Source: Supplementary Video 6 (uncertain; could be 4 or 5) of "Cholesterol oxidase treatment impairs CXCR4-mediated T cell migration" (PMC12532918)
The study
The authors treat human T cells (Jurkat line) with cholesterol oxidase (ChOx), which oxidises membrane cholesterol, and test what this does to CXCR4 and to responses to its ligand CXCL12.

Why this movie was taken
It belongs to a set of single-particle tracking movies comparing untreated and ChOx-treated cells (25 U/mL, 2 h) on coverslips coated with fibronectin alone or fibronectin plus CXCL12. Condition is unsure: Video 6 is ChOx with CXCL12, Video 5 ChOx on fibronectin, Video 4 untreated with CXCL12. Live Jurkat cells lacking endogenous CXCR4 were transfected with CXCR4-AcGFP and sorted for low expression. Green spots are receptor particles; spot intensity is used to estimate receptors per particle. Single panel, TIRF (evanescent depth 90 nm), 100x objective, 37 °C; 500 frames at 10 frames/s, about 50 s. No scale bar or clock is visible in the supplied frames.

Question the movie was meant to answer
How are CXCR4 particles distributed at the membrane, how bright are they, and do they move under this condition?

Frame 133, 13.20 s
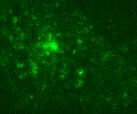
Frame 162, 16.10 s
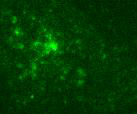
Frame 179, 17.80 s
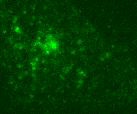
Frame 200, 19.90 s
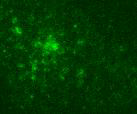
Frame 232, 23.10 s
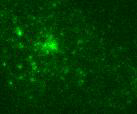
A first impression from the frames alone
The diffuse patch may resolve into two spots, with one moving outward, overshooting and creeping back. The notes describe collapse into one particle. In the sampled frames the broad patch at 9.9 s lies between two later sites. By 14.2 s it looks like two weak spots, one nearer the outer neighbour and one level with the core. By 16.1 s the outer one is the bright particle and the inner one remains as a small flattened pool that recurs until about 32 s. The outer one continues outward until about 17.8 s, pauses, then creeps back toward the core by about 23-29 s and stops. A receptor-loaded tubule extending, rounding into a body at its tip and being drawn back would give this sequence; so would a patch of membrane contact dividing between two traps. The split and overshoot are read from low-contrast thumbnails and are tentative; the cause is inference.

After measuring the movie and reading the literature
A receptor blob moves to a faint spot
In one T cell, most likely on a chemokine-coated surface, a diffuse blob of the receptor CXCR4 fades, regathers, slides for about two seconds to where a faint spot already stood, brightens, and later creeps back part of the way; it does not clearly split in two.

What is missing comes first. No test of mechanism is possible in this one-colour file, and all tool calls are used. Only 4 of 14 appearance events detected across four tracking movies were inspected; 2 fit the reading below.

The movie shows CXCR4-AcGFP at the base of a live Jurkat cell. File order and the look of its siblings make it most likely Video 4, untreated with CXCL12 (inference).

The first reader saw a patch split, one half running outward and creeping back. The run and return are real. A diffuse patch near (18,40) fades by 11 s and regathers by 15 s. From 15.2 to 17.2 s its centre passes through intermediate positions, y 37.3 to 29.4, and amplitude nearly triples by 17.7 s. It creeps back about 5 px by 28 s, then drifts outward again after 38 s. Drift and compression are too small to explain this.

The split is not supported: the inner 'daughter' is there at time zero and only brightens modestly at 13.5-19 s.

What the stills missed is a faint spot standing at the outer end from 0 to 15 s. The body arrived within about a pixel; 1% of the searched area is that close to a comparable spot, a post hoc figure.

Brightness evidence is mixed. The fixed region gains about 40%, but patch plus spot can account for the light on arrival if the 14.7 s patch value is used; only at 20-22 s is it clearly exceeded. Whether the faint spot stays behind is also open: residual light is distinct at 23-27 s, not at 27-33 s.

Video 6 (ChOx plus CXCL12) has one similar sequence: a body moves toward a faint spot, dims, and a bright particle settles there, later drifting away. The body first stopped about 4 px short. In the fibronectin-only movies implanted copies at full or half strength were found, but three Video 5 events score like the Video 6 match and were not inspected. Dependence on CXCL12 is therefore not claimed.

Best reading: a receptor-loaded carrier pausing at or beside a standing receptor spot (45%); surface-cluster merging is close behind (33%). A drawn-back tubule is unlikely.

The paper's text passages and Fig. 6 give summary mobility and brightness only. The nearest opened paper, PMC7848080, already describes confined and actively moving CXCR4 particles, some possibly vesicular. What remains is two instances of arrival at a standing spot: a new case of a known kind, of modest interest.

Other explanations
1. Lateral merging of a mobile surface cluster with a standing one: 33%. For: merging geometry, the paper's clustering theme, and the light on arrival roughly equals the sum with one patch estimate. Against: the diffuse fade and return; dimming en route in Video 6; later gain to 6,400.
2. Local membrane contact or ruffle changing TIRF brightness: 14%. For: diffuse patch, rising brightness. Against: the outer neighbour 10 px away stays put and does not brighten in step, and the end state is compact for over 30 s.
3. First reader's tubule extended and drawn back, or patch divided between two traps: 7%. For: outward run, reversal, modest inner brightening at the right time. Against: the inner pool is there from time 0 and no line joins the sites in 5-frame means.
4. Compression, drift or fit artefact: about 1%. It explains the flat inner-pool shape, not the 8 px run, near threefold amplitude rise or return.

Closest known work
Nearest opened: PMC7848080 (keyword passages): CXCR4-HaloTag tracked by TIRF in T cell synapses; free, confined and actively moving particles, with central confined ones 'possibly in internal or extracellular vesicles'. Same receptor and method. Left as new: a diffuse body fading, regathering and stopping at a standing receptor spot, 2 events.
PMC5913236 (keyword passages): T cell receptor in a mobile, long-lived endocytic network in Jurkat cells; same kind of carrier, different receptor, mostly confocal.
PMC4217495 (keyword passages): receptors retained at insertion sites and repeated exocytosis at hot spots in neurons; reused sites, but pH tag, other cells, no lateral approach in passages read.
PMC9315926, PMC11383527, PMC13167113 (keyword passages): same laboratory's CXCR4-AcGFP tracking; no such event in the passages found; their videos were not watched, so it may be visible there.
PMC8265274, PMC4571095: abstracts only, not opened; T cell recycling carriers and vesicle tethering.

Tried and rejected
Two-daughter division: rejected, inner pool pre-exists. Drift, duplicates and compression bias as cause: excluded. Light gain beyond patch plus spot on arrival: withdrawn, as it depends on which patch frame is used. A permanent pair at the landing site: two-component fits suggested it, but the mirror control does not support it at 27-33 s. Link to CXCL12: withdrawn as a finding, because three MOESM8 events score like the matching MOESM9 event and were not inspected. Other MOESM9 events at (90,76) and (74,81): unreadable in the crowded centre. In MOESM9 the starting place (59,57) was itself a standing spot, seen before and after the move, so a brightness hand-over between fixed spots was not ruled out there. No micrometre values: no pixel size in the passages read. No correction for choosing the event after seeing it.

